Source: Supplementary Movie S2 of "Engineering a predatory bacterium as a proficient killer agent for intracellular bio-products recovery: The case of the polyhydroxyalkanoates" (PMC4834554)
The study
The authors mix the predatory bacterium Bdellovibrio bacteriovorus, a small, highly motile cell that invades the periplasm of other Gram-negative bacteria, with prey that store polyhydroxyalkanoate (PHA) as granules in the cytoplasm. They test whether the predator could serve as a lytic agent for collecting such intracellular products, using wild-type HD100 and engineered mutants.

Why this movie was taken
It shows a co-culture of the B. bacteriovorus Bd3709 mutant (PHA depolymerase gene phaZBd disrupted) with Pseudomonas putida KT2440 that had accumulated medium-chain-length PHA, 24 h after mixing. Movie S1 shows the same pairing at time zero. Single panel, grey-scale; the paper's routine imaging is phase contrast with a 100X objective. There is no fluorescent marker or stain; contrast comes from the optics. The red clock runs from 00:00:00 to 00:00:09, apparently hours:minutes:seconds, so about 9 s of filming. No scale bar is given, and nothing in the frames is labelled.

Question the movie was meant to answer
After 24 h together, what is present in the co-culture, in what form and arrangement, and what moves?

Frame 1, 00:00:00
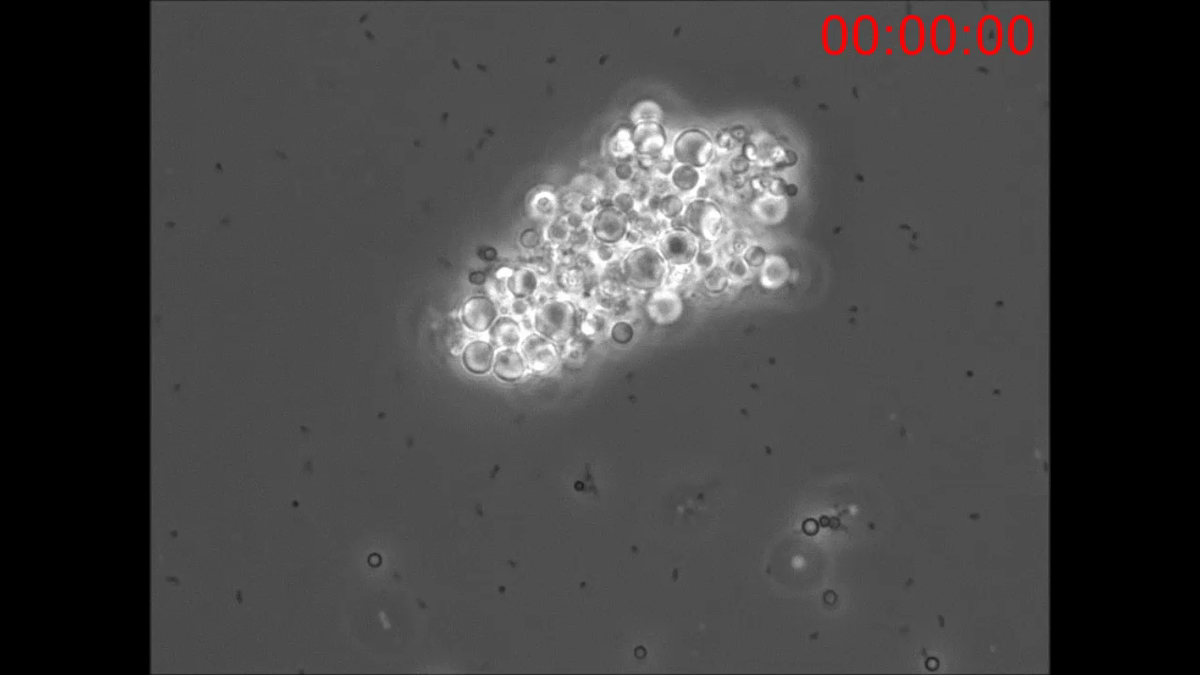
After 24 h the hunt looks largely over: no intact prey rod is in focus, whereas the time-zero film of this pairing is full of granule-packed rods more than twice as long and about twice as wide as these cells. The liquid holds many tiny dark cells, short rods or commas, most likely attack-phase Bdellovibrio. Normally this predator swims by a single flagellum, attaches to a Gram-negative cell and enters its periplasm. The prey rounds into a bdelloplast, and the predator digests its contents, elongates, septates and lyses the shell to release progeny. P. putida's stored mcl-PHA lies in cytoplasmic granules that lysis can free. Wild-type predators can hydrolyse some of it with the depolymerase PhaZBd; the mutant lacks that enzyme, so more polymer should survive.

A large, highly refractile cluster of packed spheres fits released PHA. The biggest dozen or so spheres are roughly three small-cell lengths across, more than twice the width of a whole prey rod, so granules have probably merged; mcl-PHA is soft and amorphous, which would favour this. Cell debris probably helps hold the cluster together. The isolated dark-rimmed rings are ambiguous: free droplets or remaining bdelloplasts. One out-of-focus, rod-shaped refractile body near a ring could be an unlysed prey cell at another depth. Without a stain, the polymer identity is inferred from the background and refractility. The coming seconds can show which bodies swim, which only jiggle by Brownian motion, and whether the cluster stays put; the lysis itself has already happened.

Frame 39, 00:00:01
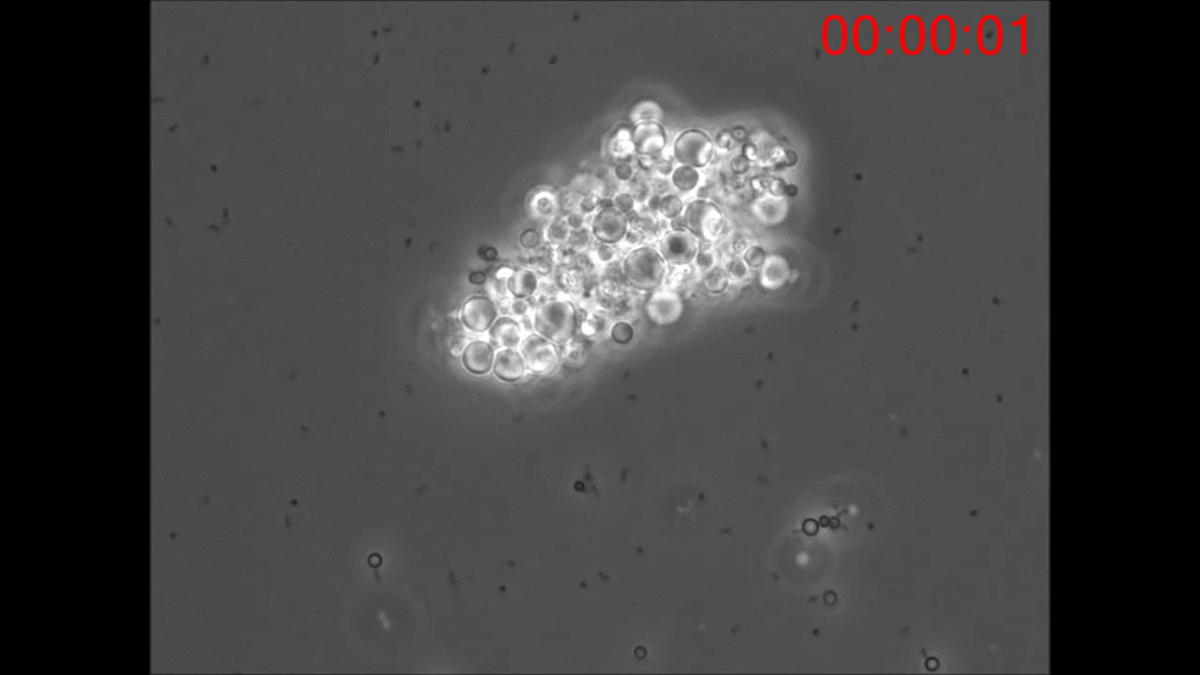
The predators are alive and motile, and one of them docks on a ring while the released material stays put. Within about a second roughly half of the small dark cells, most of the elongated ones, have left their places, too far to match one by one between the two moments. Bulk flow is unlikely, because the out-of-focus bright bodies shift only slightly, as in Brownian jiggling. Flagellar swimming is the likelier cause and supports reading these cells as attack-phase Bdellovibrio, although stray motile prey cannot be excluded. The other half, mainly compact cells, stay in place, probably stuck to the glass or no longer motile.

On the side of the field away from the ring chain, an isolated ring that was bare at the start now carries a small cell, held by one end and pointing outward. The cell comes into view beside the ring and is end-on within about a tenth of a second. So fast an arrival fits a swimmer attaching by a pole better than drifting debris; it does not show entry. Another small cell lies beside a ring below the chain, which could be a chance pass.

The spheres in the cluster keep their neighbours and outlines, with no fusion or shedding, so the mass is cohesive and probably settled or attached. If its polymer merged, that happened earlier. The rings hardly jiggle, suggesting they adhere to the glass.

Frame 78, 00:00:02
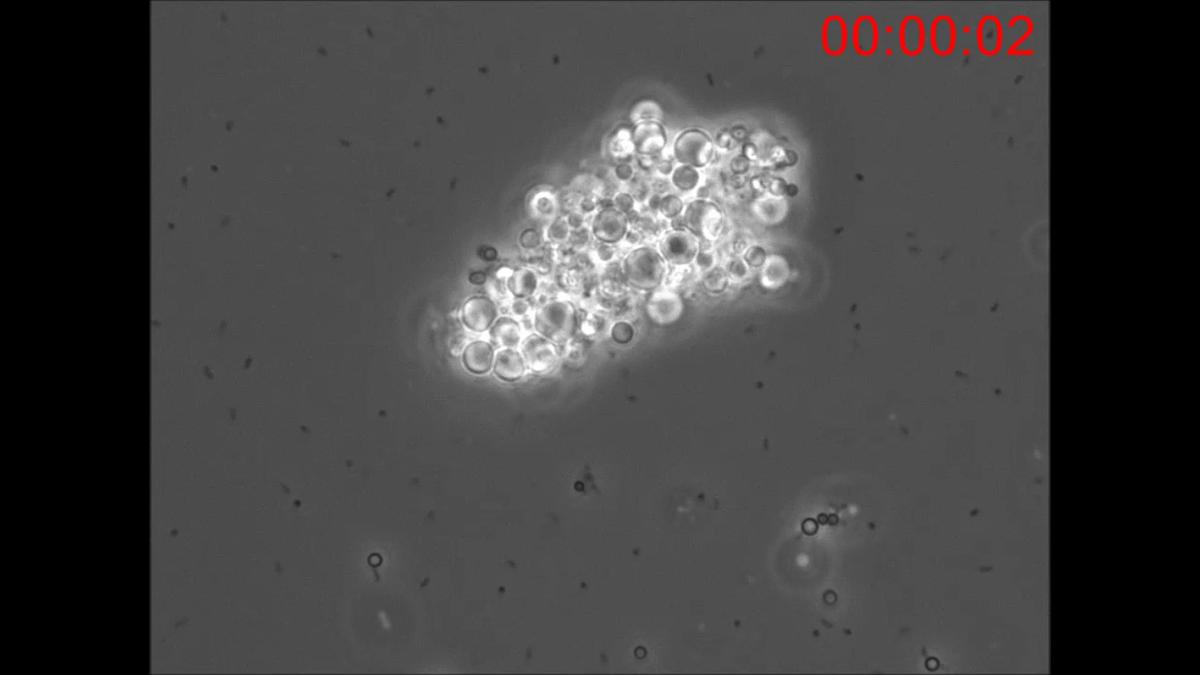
The predators keep swimming and the released material still does not change. Most elongated small cells reach new positions within a fraction of a second, in no shared direction, while neighbouring cells stay put. That mix argues against flow and supports independent flagellar swimming. The clearest swimmers cover roughly 18 of their own lengths per second, about 20 micrometres per second if a cell is near 1 micrometre long; in other studies attack-phase Bdellovibrio swims at tens of micrometres per second or faster. Many of the cells that stay look like compact dots, perhaps stuck by one pole and seen end-on.

The small cell beside the ring below the chain has gone, so that was probably a chance pass or brief touch. The cell that docked on the isolated ring is still there, its outer end swinging while its near end stays on the ring, so this contact has become a lasting one.

The cluster's spheres keep their neighbours, and swimmers do not visibly gather around it. Freed polymer offers no periplasm to enter, so the predators probably keep searching on their own reserves.

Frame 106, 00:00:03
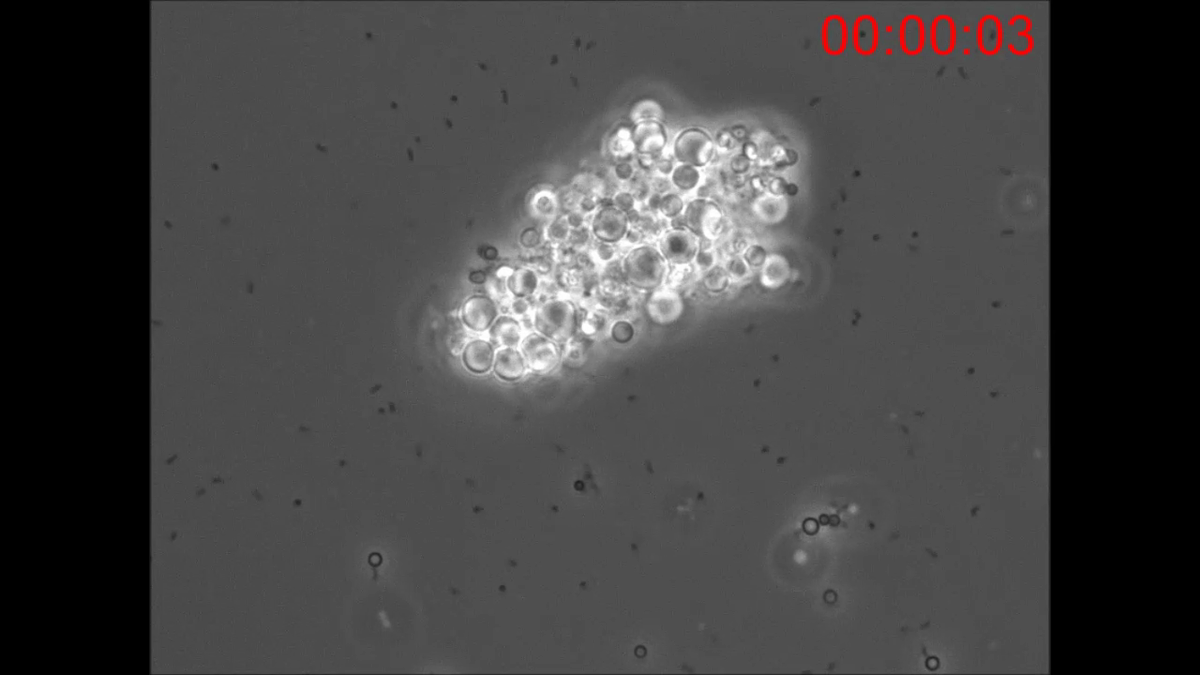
The swimming predators keep redistributing while the released material still holds together, so the co-culture continues to look like a finished lysis with a searching population. Many small cells again reach new places, in mixed directions, but several compact ones have kept their spots since the last note, which fits adhesion to the glass. A pair of compact cells below the rings has left, however, so a dot-like outline alone does not mark a stuck cell.

One out-of-focus, refractile body that recently came in at the edge of the view drifts in one direction by a few small-cell lengths, unlike the others, which only jiggle. It is probably a free droplet or cell remnant carried by weak local flow at another depth, or possibly moved by swimmers.

The cluster's spheres neither merge nor detach. The isolated ring keeps its docked cell, still held at one end and swinging, which favours stable attachment by a predator over chance contact.

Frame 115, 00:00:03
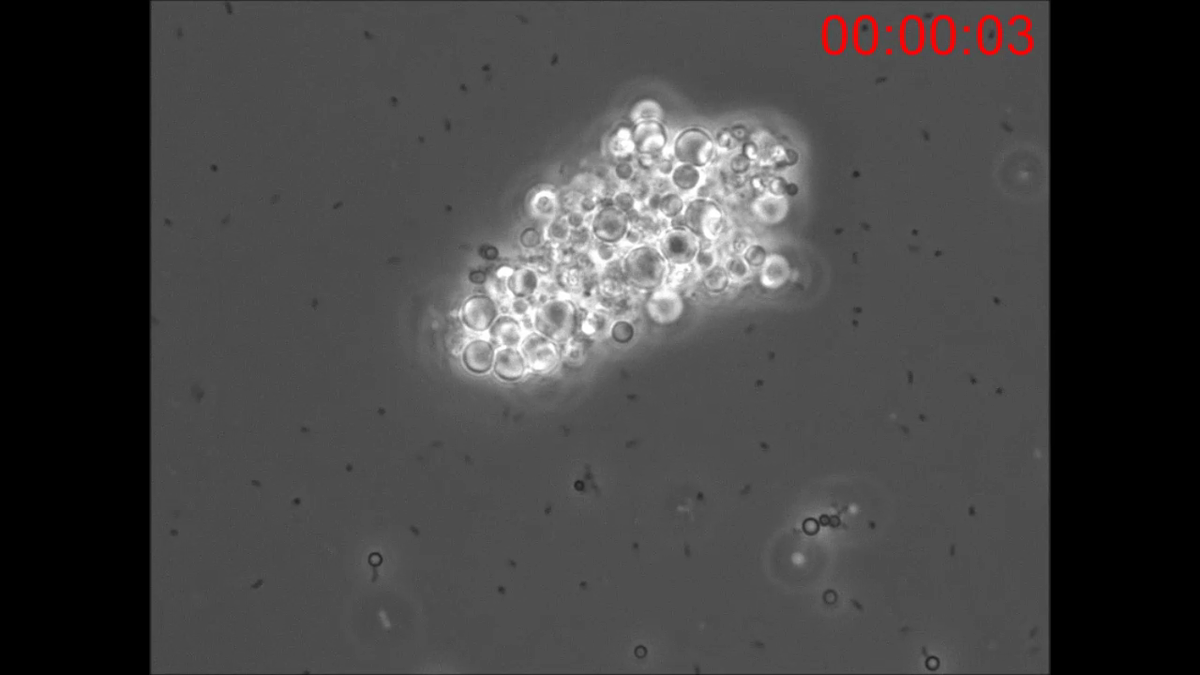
The predators keep swimming while the polymer-like mass stays inert. Within a fraction of a second most elongated cells again change place, while compact cells near them hold position, so the population still divides into free swimmers and probably glass-attached cells.

The rings differ in their contacts. One ring near the lower edge stays bare. The ring in the lower corner keeps a short dark body pointing away from it and is approached by a swimmer that moves on. The isolated ring on the opposite side keeps its docked cell, which fits lasting attachment but does not show invasion or tell whether the ring is a droplet or a bdelloplast.

The out-of-focus body at the edge moves about two more small-cell lengths, while another beside the ring chain barely shifts. That is too far for Brownian motion alone; local flow remains possible, as does towing by an unseen attached swimmer. The cluster's spheres neither merge nor separate, and no lysis is visible.

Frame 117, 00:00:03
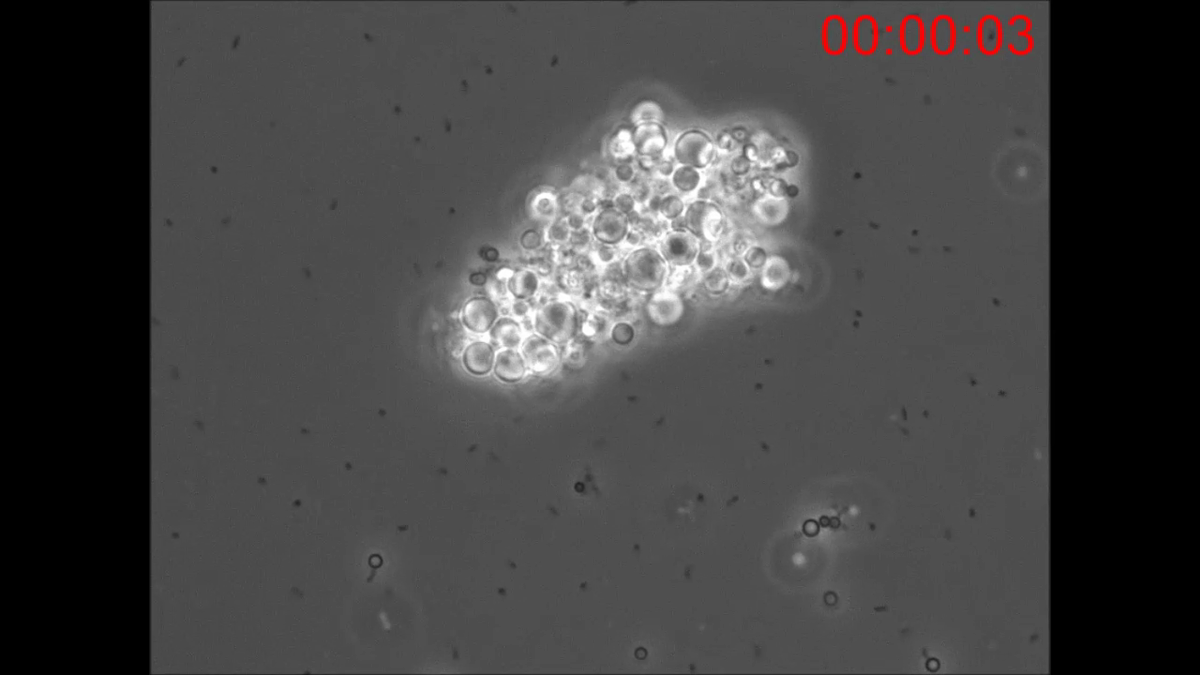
The predators keep hunting, and at this very short interval the two groups separate clearly. Across less than a tenth of a second about two thirds of the small cells stay within a cell length of their place, and most of these are compact. Most elongated cells, in contrast, have moved roughly a cell length or more in unrelated directions, or have appeared or disappeared, which fits swimming, including in and out of focus. The shortest shifts could be Brownian.

The docked cell on the isolated ring swings from pointing nearly straight away to a slant while its near end stays at the ring. That pivoting suggests a flexible, one-ended attachment, as expected of Bdellovibrio bound by a pole; tethered debris could wobble the same way but would not explain its sudden arrival. It shows no entry.

The out-of-focus body at the edge moves too little in this short time to judge its drift. The cluster's spheres still neither merge nor detach.

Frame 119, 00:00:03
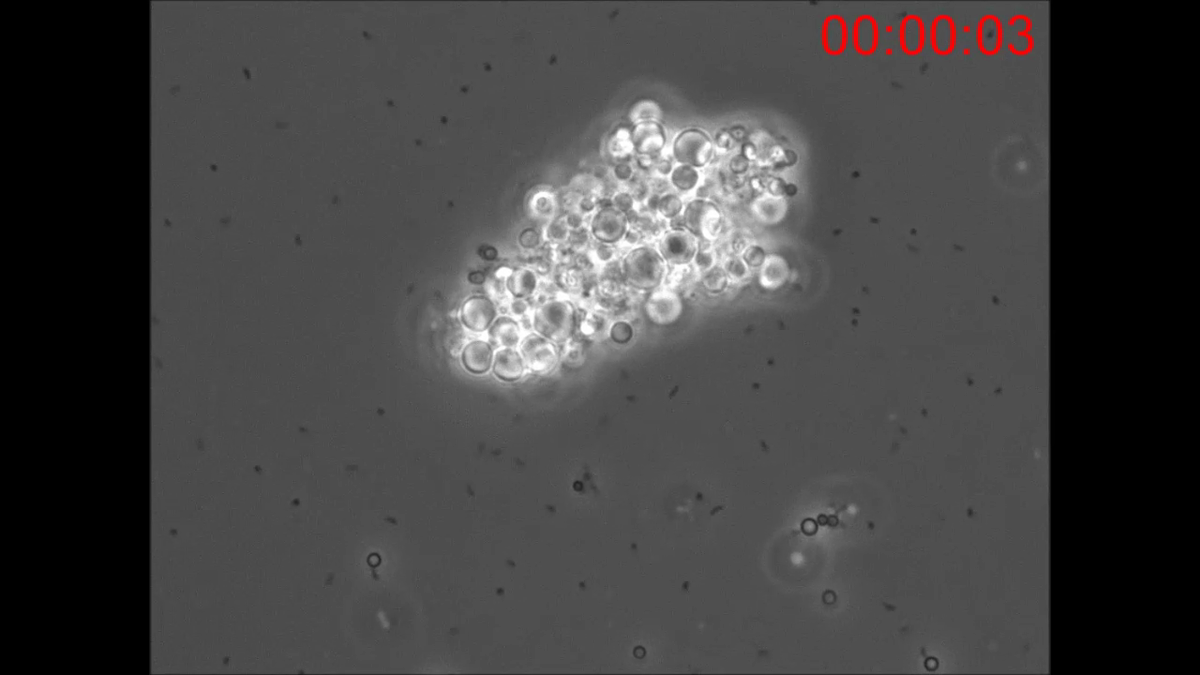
The co-culture keeps its split between swimming predators and a larger stationary group. Compact cells, rings and cluster all shift together very slightly, which is field drift, not motility. Against that, several elongated cells move one to a few cell lengths in unrelated directions, consistent with flagellar swimming.

The docked cell on the isolated ring swings back from its slant to point nearly straight away, with its near end still at the ring. This reversal strengthens the case for a one-ended tether and fits a pole-bound Bdellovibrio, though it does not exclude debris. The out-of-focus body at the edge moves less than one small-cell length in the same direction as before, a continuation of its drift.

In the cluster, a few large spheres look slightly flattened where they meet, without merging. If this is real contact and not overlap, the material is soft, and proteins or debris on the surfaces may be resisting fusion. No predator visibly enters or consumes it.

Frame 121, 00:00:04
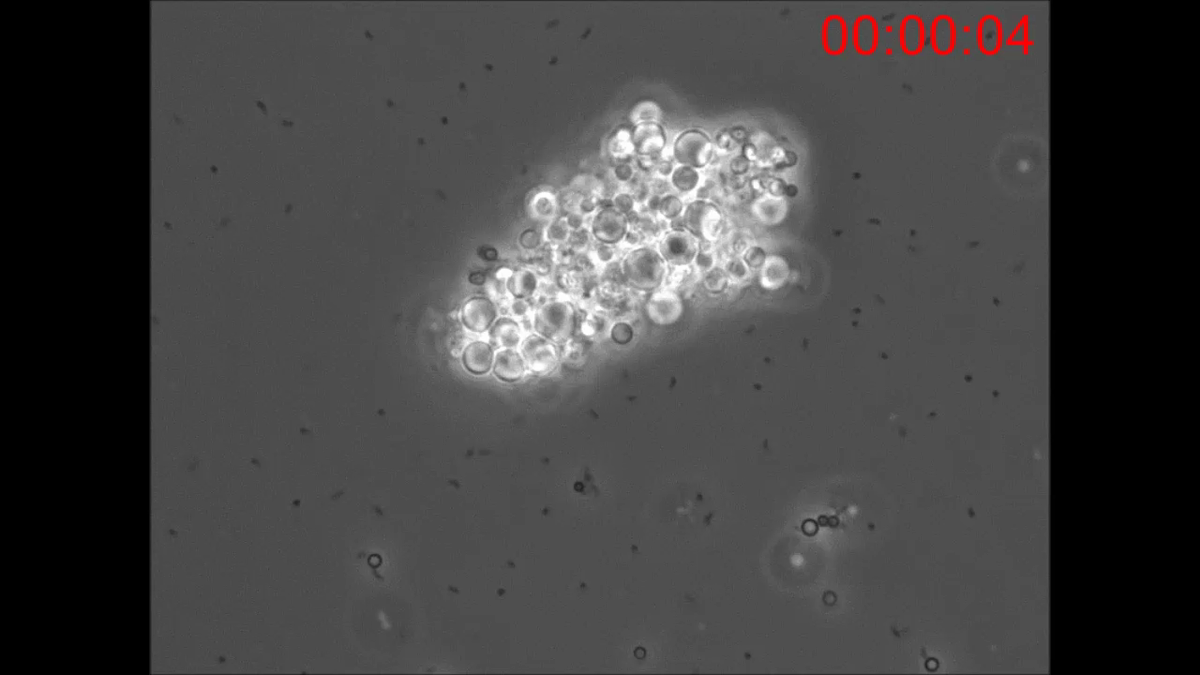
The predators go on searching in a spent culture, and the released material stays unchanged. Several elongated small cells have moved or turned in unrelated directions, while many compact cells hold their spots, apart from the slight drift they share with the rings and cluster.

The docked cell on the isolated ring slants away again, its near end still at the ring. This repeated swinging suggests a persistent one-ended tether that neither detaches nor, over these seconds, moves inward, most likely a pole-bound Bdellovibrio. A second small dark body now lies close to the same ring on its other side; one appearance could be a chance pass.

In the cluster, the flattened faces between large spheres persist, and one sphere looks polygonal among its neighbours. Lasting contact without merging fits soft polymer kept apart by surface material, though overlap in depth could mimic facets. The out-of-focus body at the edge creeps on by less than a cell length, in step with its earlier drift.

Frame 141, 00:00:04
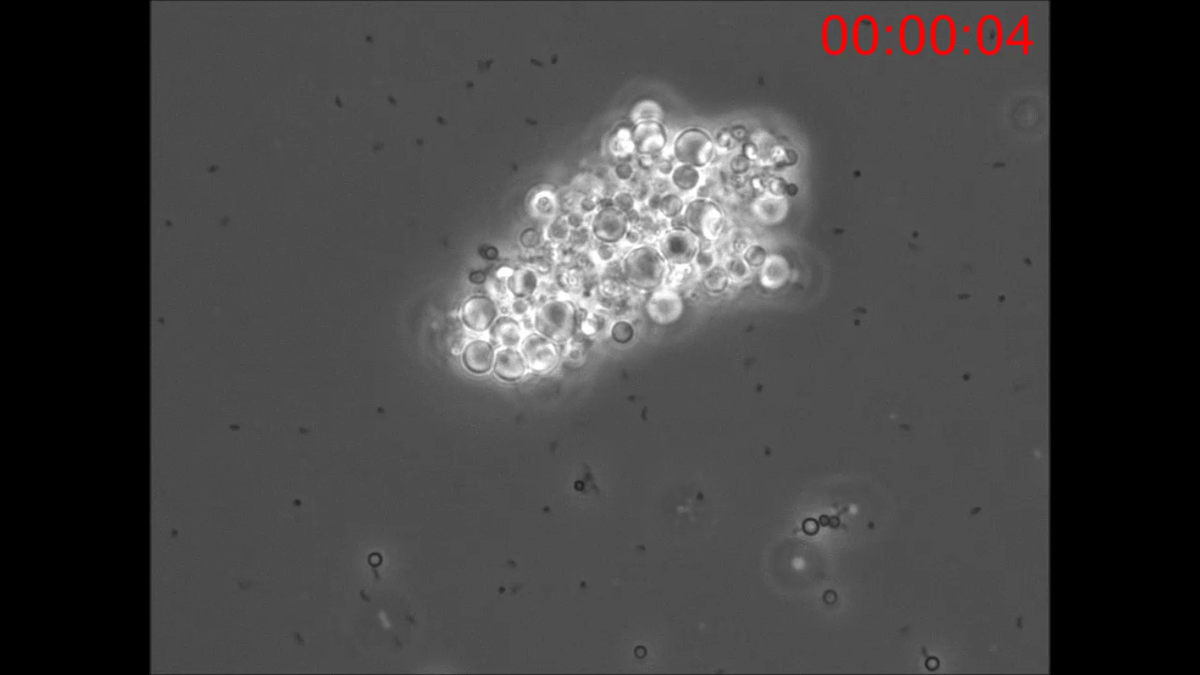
The predators keep searching, and the freed, probably PHA-rich material still does not react. Elongated cells in open liquid again change place or leave the focal plane in unrelated directions, while many compact cells, including a close pair between the cluster and the edge, hold their spots, as glass-attached cells would.

The out-of-focus refractile body at the edge drifts on. It travels about four small-cell lengths in a mostly consistent direction and its centre dims, so it is also changing depth. Its neighbour near the ring chain only jiggles, so this is not field drift. So smooth a course suits weak local flow at its depth, although towing by an unseen swimmer remains possible.

The second dark body beside the isolated ring stayed end-on for a moment and has gone, so that was a brief encounter. The docked cell swings back toward straight, still held at one end and not entering. The cluster's spheres neither fuse nor detach.

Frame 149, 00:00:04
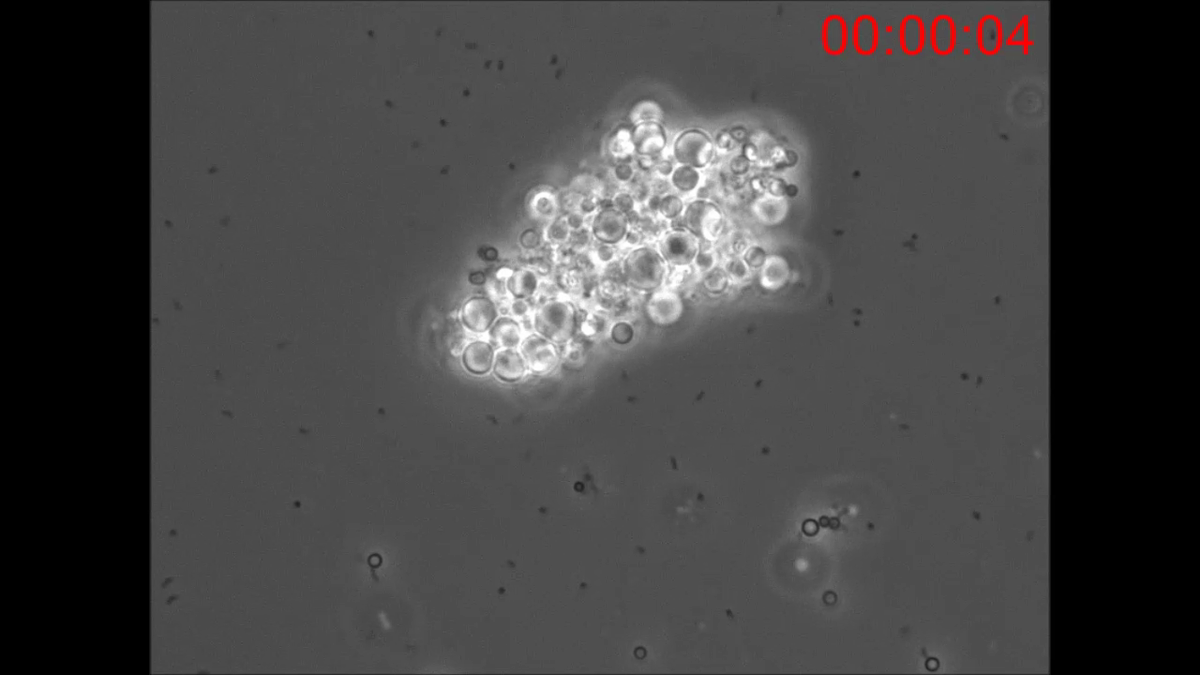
The predators keep exploring while the released material stays inert, so the spent culture continues with no visible new lysis. Elongated cells away from the cluster again move or turn in unrelated directions, some leaving focus, while many compact cells keep their places beyond the slight shared drift.

Some stationary cells gain or lose a close neighbour: one on the far side of the cluster now has a second small cell beside it, while another below the cluster has lost its companion. These look like brief passes between swimmers and glass-attached cells. Nothing here suggests that predators attack each other or are dividing.

The edge body slows, covering about one small-cell length, and its driver stays unresolved. The docked cell on the isolated ring swings out to a wide slant and back within this fraction of a second, remaining held at one end without moving inward. In the cluster, the spheres keep their facets and neighbours, consistent with a stable, cohesive deposit that the predators neither enter nor visibly erode.

